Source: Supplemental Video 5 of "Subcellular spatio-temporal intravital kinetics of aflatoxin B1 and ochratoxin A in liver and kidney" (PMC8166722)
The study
The authors use two-photon microscopy in anaesthetised mice to follow two blue-autofluorescent mycotoxins, ochratoxin A and aflatoxin B1 (AFB1), in the intact liver and kidney after injection into the tail vein.

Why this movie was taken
It examines different zones of one liver lobule in a living mouse given a single intravenous bolus of AFB1 (1.5 mg/kg). Blue is AFB1 autofluorescence, with some tissue autofluorescence already present before injection. Red is TMRE, a dye that reports mitochondrial membrane potential and is used to show tissue morphology; stronger red marks the periportal region and weaker red the pericentral region. The imaging plane was set parallel to the hepatocyte sheets. Recording began shortly before the injection; the exact injection time is not printed. Single panel; the printed clock runs from 0.0 to 63.2 min. Scale bar 50 µm.

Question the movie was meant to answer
How does the AFB1 signal change over time in the nuclei and cytoplasm of hepatocytes, and does this depend on their position in the lobule?

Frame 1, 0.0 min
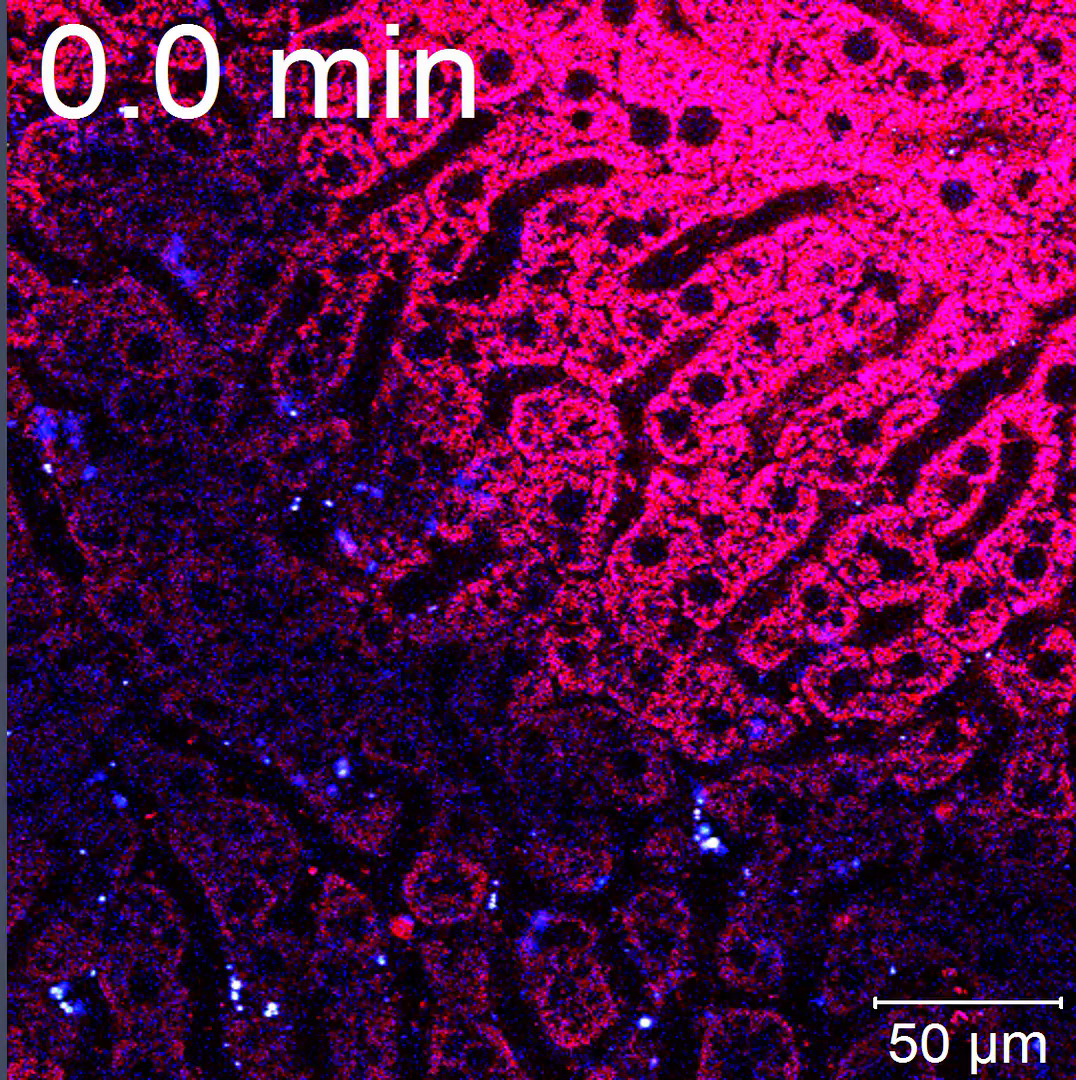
The liver lobule is at rest here, most likely before AFB1 reaches it: hepatocyte nuclei and sinusoids are dark, and only endogenous autofluorescence occupies the toxin's channel. Hepatocytes form plates one cell thick between sinusoids, through which blood flows from the portal to the central side. TMRE accumulates in their energised mitochondria, so it fills the periportal cytoplasm in a dense, granular pattern, leaving out the round nuclei, some of them paired in binucleate cells. Its drop across a few cell widths marks the pericentral region, where hepatocytes still show weakly stained cytoplasm. Weaker TMRE there may reflect dye delivery as well as potential, so it need not mean damage.

The faint cytoplasmic background probably includes mitochondrial NAD(P)H, perhaps with some TMRE bleed-through in periportal cells. The bright specks and patches, commonest pericentrally and often beside sinusoids, could be vitamin A droplets in stellate cells or lipofuscin; they predate any toxin effect.

AFB1 is small and lipophilic, so it should cross membranes readily. From other work, cytochrome P450s, enriched pericentrally, convert it to an epoxide that binds DNA. The bolus therefore tests how quickly the toxin enters cytoplasm and nuclei, how long it stays, and whether zone matters.

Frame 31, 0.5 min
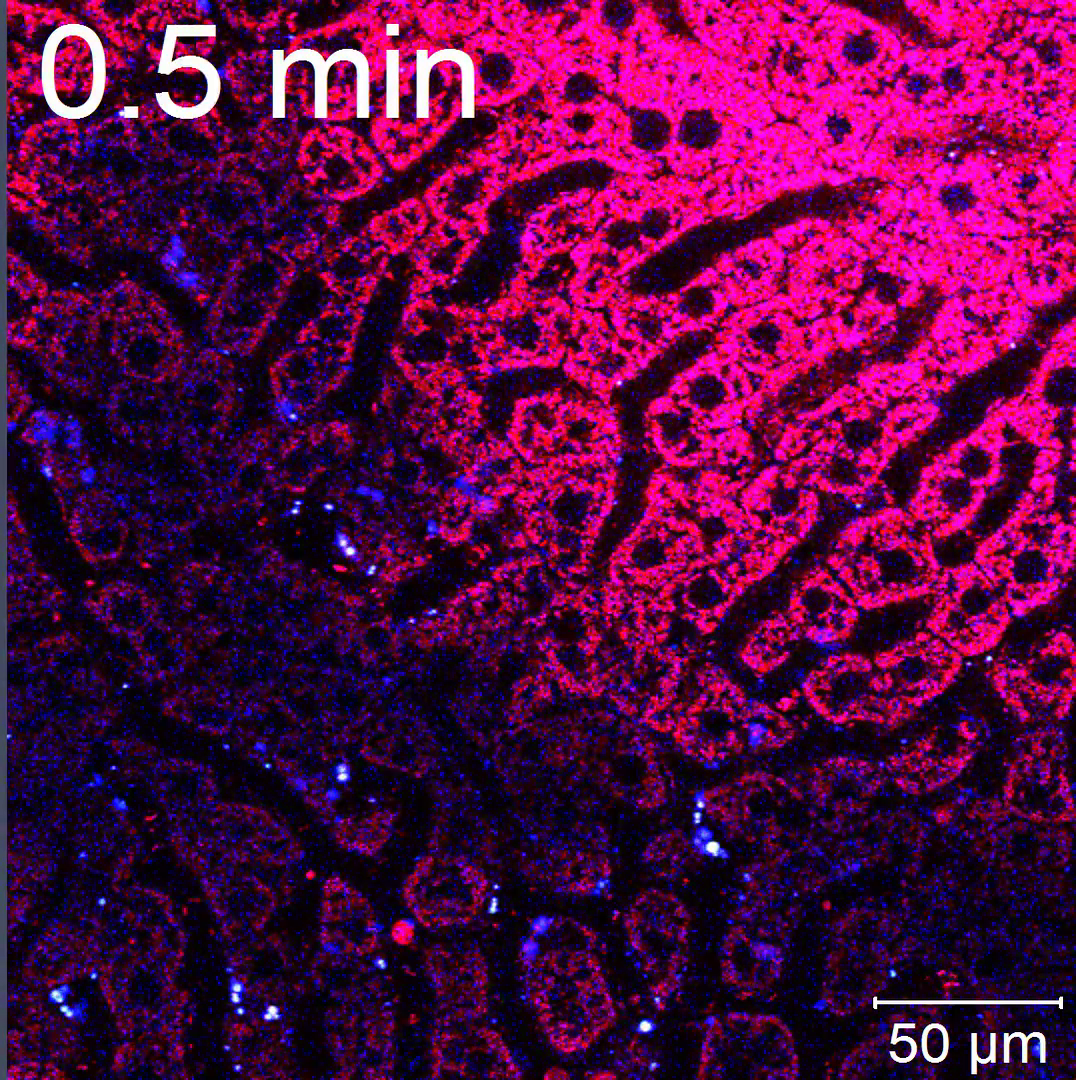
The first traces of AFB1 are just reaching the portal end of this lobule, while nearly all of it is still at rest. In a few of the most periportal hepatocytes, nuclei that were dark at the start have begun to brighten by 0.5 min with no change in their TMRE, so toxin has probably already entered them. Elsewhere the nuclei stay dark, the cytoplasm has not brightened and the sinusoids carry no wave of fluorescence. A delay fits the route: tail-vein blood must pass through the heart and lungs before entering the liver by the hepatic artery and, via the gut, the portal vein.

TMRE keeps its steep periportal-to-pericentral gradient, so mitochondria are holding their potential, giving a stable baseline. Some sinusoids look wider or sharper only because the tissue shifts slightly in depth, probably with breathing, so this is not vasodilation.

The autofluorescent deposits stay in place, which fits storage in resident cells. A round TMRE-positive body beside a pericentral sinusoid also stays put, perhaps an adherent leukocyte or a resident non-parenchymal cell rather than something carried in the blood.

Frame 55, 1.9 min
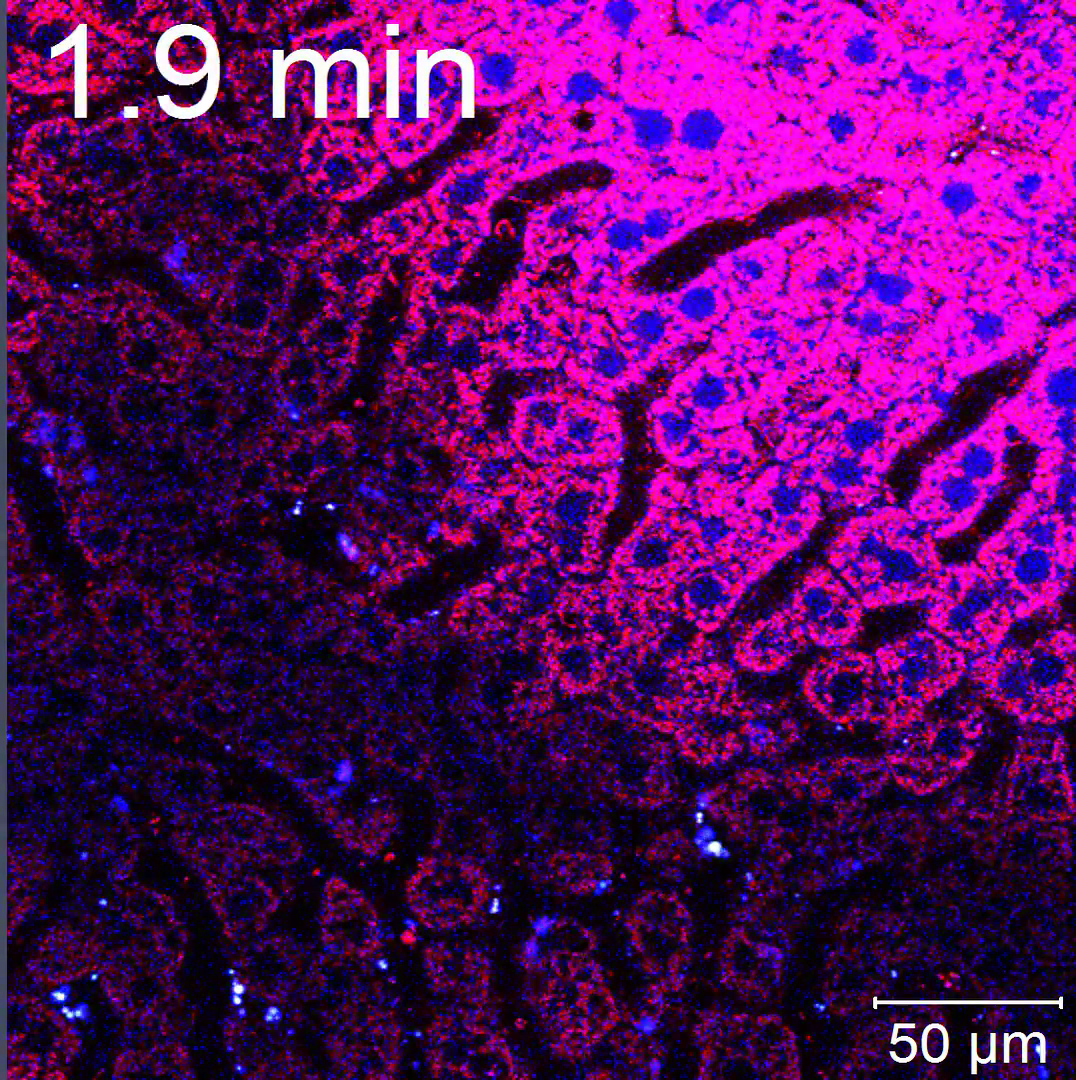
AFB1 is now entering the lobule in force, and periportal hepatocytes are taking it up first. The few nuclei nearest the portal end were already bright by 0.8 min; filling then spreads cell by cell, and by 1.9 min periportal nuclei have reached roughly four fifths of their highest level, with their cytoplasm brightening too. The nuclear rise is the cleaner evidence, because the nuclei exclude TMRE and bleed-through cannot explain it. The toxin therefore crosses the plasma membrane and enters the nucleus within about a minute, probably by diffusion through membranes and nuclear pores. Fluorescence alone cannot separate free toxin from bound toxin or fluorescent metabolites.

Nuclear signal fades through the mid-zone, where it is only beginning to rise, and pericentral nuclei have not changed. Since blood meets periportal cells first, upstream hepatocytes probably extract much of the toxin. Dark sinusoids fit efficient extraction, although a brief blood peak could have been missed once images came only every 20 seconds. Faster pericentral metabolism or unequal optical detection could also contribute. Periportal TMRE persists, so entry has caused no obvious loss of mitochondrial potential.

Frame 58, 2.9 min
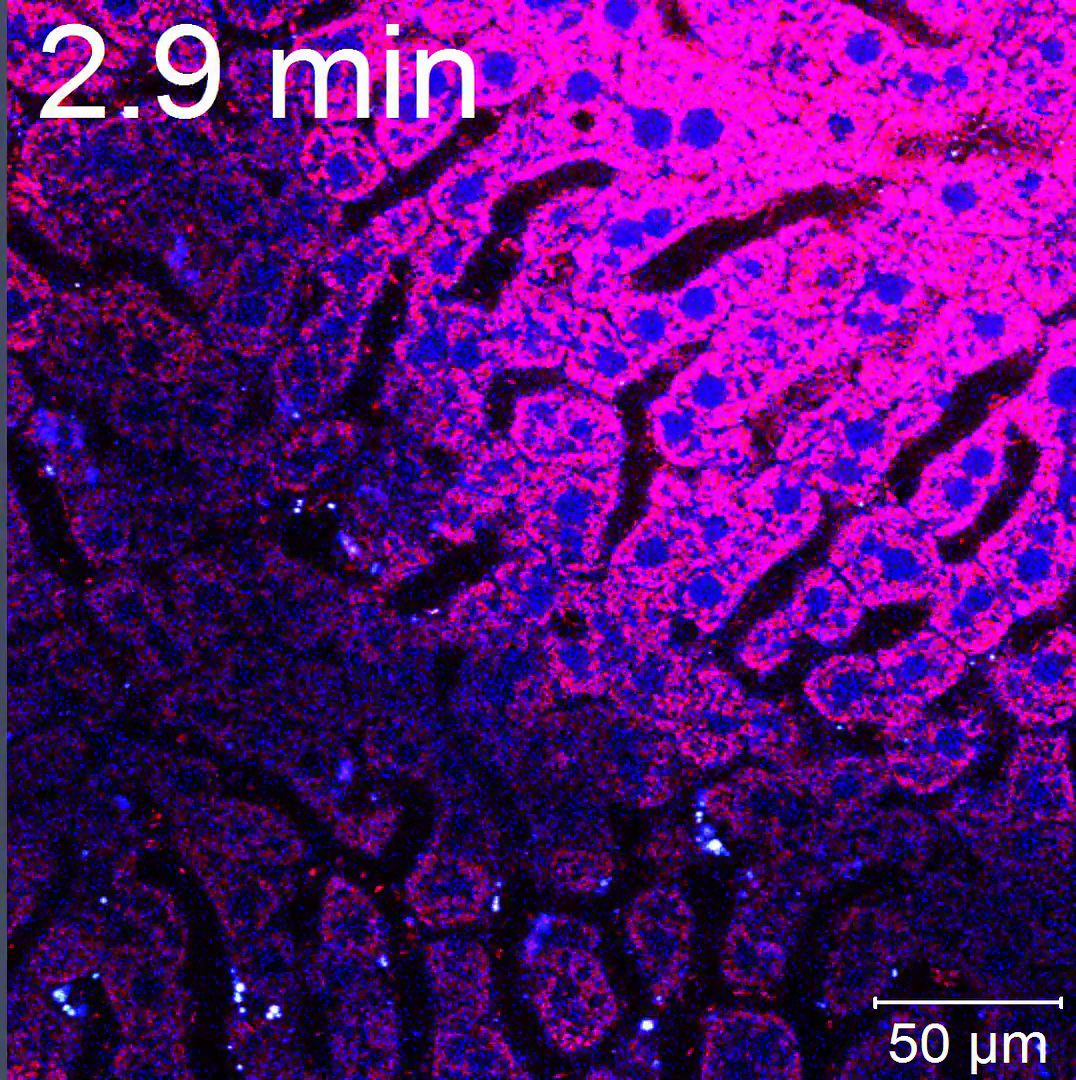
AFB1 is now loading hepatocytes farther down the lobule, and the boundary of visible uptake moves through the mid-zone into the first pericentral cells. Mid-zone nuclei were dim at 1.9 min; they double in brightness over this minute, as their cytoplasm also brightens. Periportal nuclei finish filling and level off by about 2.5 min, near the top of the display range, so the toxin is being held or replenished there.

Blood normally crosses a sinusoid in seconds, so transit alone is too fast to explain this lag. More likely, upstream cells extract AFB1 until they approach balance with the blood, and more then passes downstream. A uniform rise seen through unequal detection fits less well, because pericentral nuclei stayed at their starting level while periportal ones were nearly full.

Pericentral nuclei and cytoplasm have only begun to brighten, and most nuclei there are still dimmer than their cytoplasm. Sinusoids stay dark beside loaded cells, consistent with strong concentration inside hepatocytes. The round TMRE-positive body beside a pericentral sinusoid has shrunk and disappeared, so it was perhaps a cell that moved on or left the plane. TMRE still marks polarised mitochondria in loaded cells, with no obvious early toxicity.

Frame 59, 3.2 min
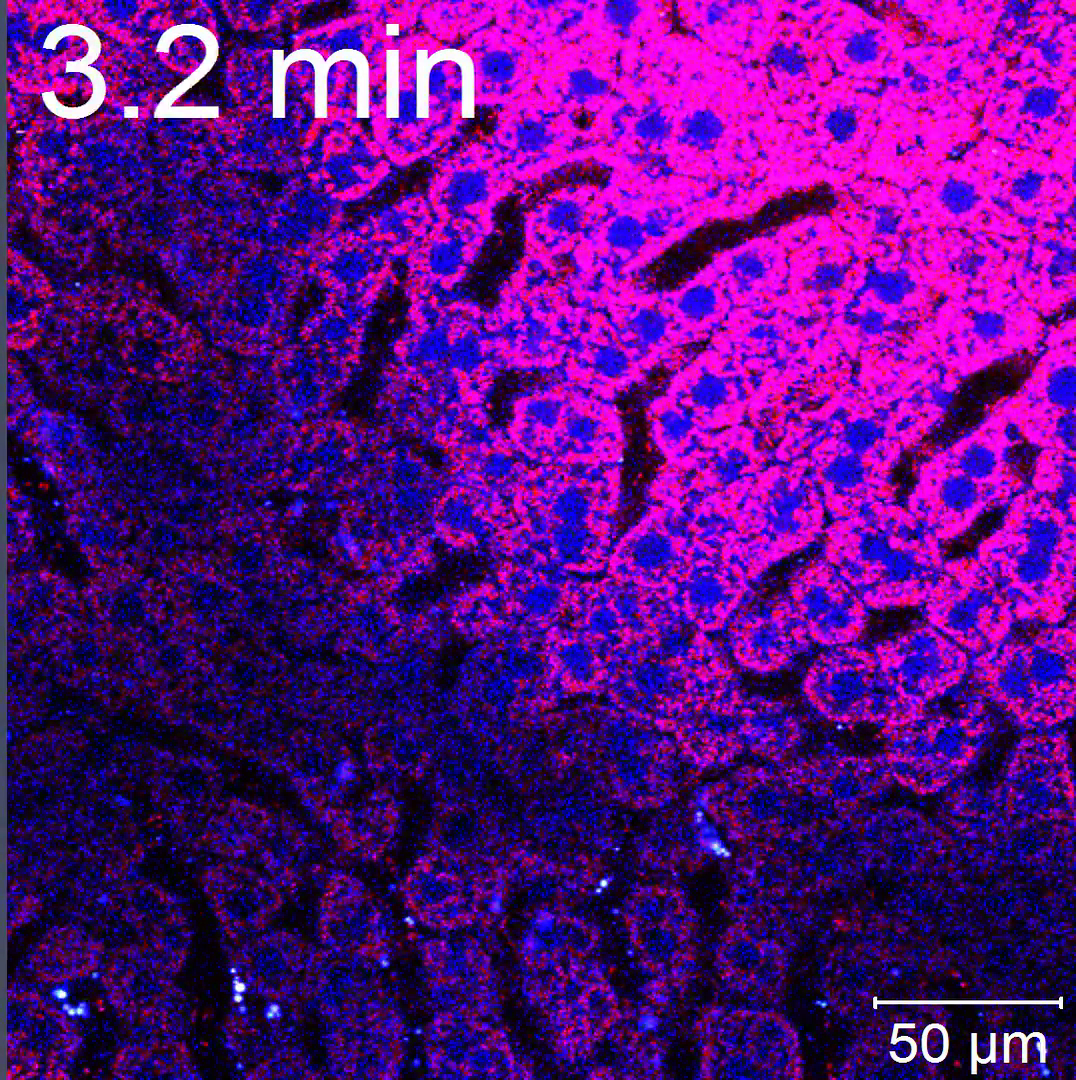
AFB1 keeps spreading downstream even over these roughly 20 seconds. Every pericentral nucleus that can be followed brightens, gaining about half again on what it already held, and mid-zone nuclei gain about a tenth. The tissue has shifted slightly in depth, bringing different nuclei into the plane and making several sinusoids look narrower, but the same steady rise was under way before the shift, so downstream filling is real while the narrowing is not constriction.

Periportal hepatocytes meanwhile hold their load with no sign of clearance: their nuclei, including pairs within binucleate cells, stay filled. The toxin is now probably exchanging between blood, cytoplasm and nucleus, so continued supply can offset early metabolism or export. Many pixels there are at the display maximum, so a small further rise could be missed.

Pericentral nuclei are still mostly dimmer than their cytoplasm, as they were before the toxin, so the zonal difference persists, though it is closing. That fits upstream cells nearing balance and letting more AFB1 pass. Periportal mitochondria still retain TMRE, giving no sign of acute depolarisation.

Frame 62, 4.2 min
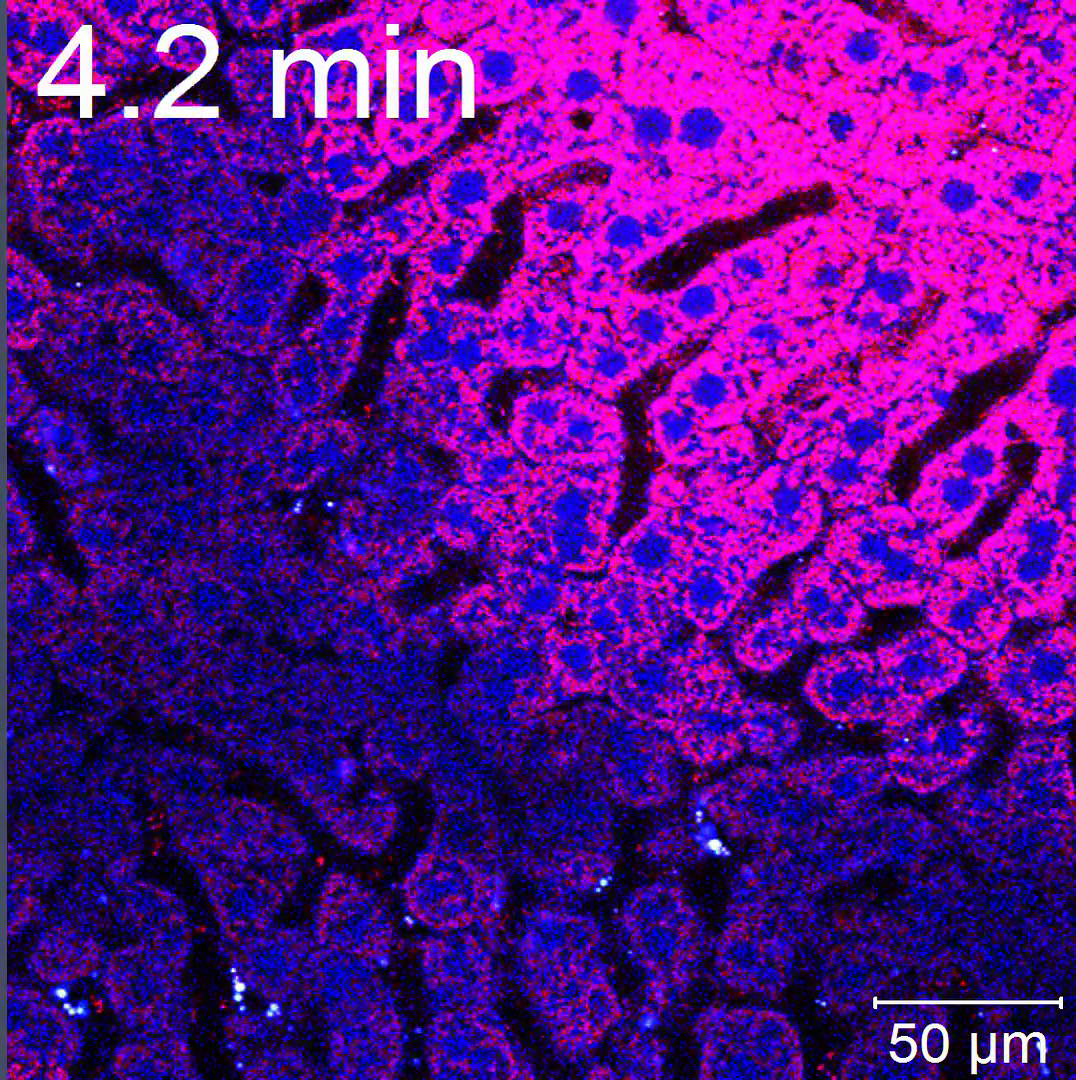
AFB1 is now filling the pericentral hepatocytes quickly, while the periportal cells hold what they took up. Over this minute the pericentral nuclei nearly double their gain over the starting level, and all of those that can be followed brighten. Their cytoplasm rises too and stands out clearly from the dark sinusoids. The increase is steady from image to image, so the slight change of tissue depth cannot account for it. Probably this is toxin passing periportal cells that are nearing balance with the blood.

Pericentral nuclei began darker than their cytoplasm and about two thirds now exceed it, so the toxin is entering these nuclei as readily as the cytoplasm. With no strong TMRE to colour the cytoplasm here, the whole cell brightens together and the nuclei look less distinct than those upstream. Mid-zone nuclei are close to full.

Periportal nuclei, including binucleate pairs, neither empty nor fill further, so uptake there is at a plateau or hidden by display saturation. The lag between zones now looks more like slow delivery than a lasting exclusion of toxin from pericentral cells. TMRE remains strong in periportal mitochondria, with no obvious loss of potential.

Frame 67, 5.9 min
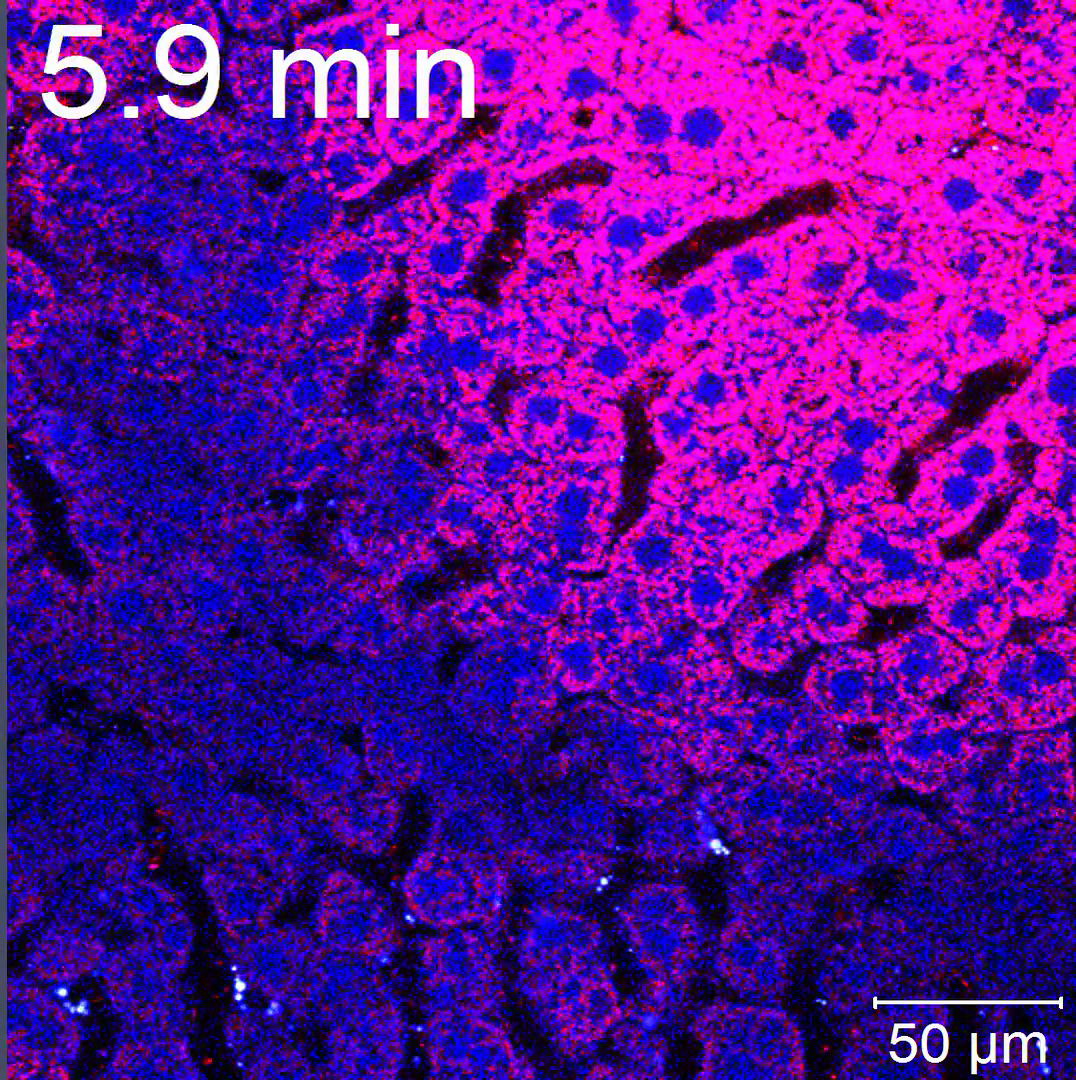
The lobule is now doing two things at once: pericentral hepatocytes are still gaining AFB1, while periportal hepatocytes have just begun to lose it. Pericentral nuclei and cytoplasm brighten gradually over these 1.7 minutes, and the rise is slower than in the minute before. About four fifths of the pericentral nuclei now exceed their cytoplasm, by roughly a tenth on average, much as in the mid-zone. The toxin therefore reaches nuclei in both zones, and the faint nuclear outline pericentrally reflects an equally loaded cytoplasm rather than empty nuclei.

Periportal nuclei, including binucleate pairs, dim slightly but almost all together, by about 6% of what they had gained. Display saturation could mask a larger fall. As the bolus leaves the blood, cells nearest the portal supply would be the first to give toxin back, while what they release, or no longer extract, can still load cells downstream. Early metabolism in the periportal cells could add to the loss. The zonal gap is thus narrowing from both sides.

Depth shifts narrow several sinusoids together. Periportal TMRE remains strong and granular, with no evident depolarisation despite several minutes of exposure.

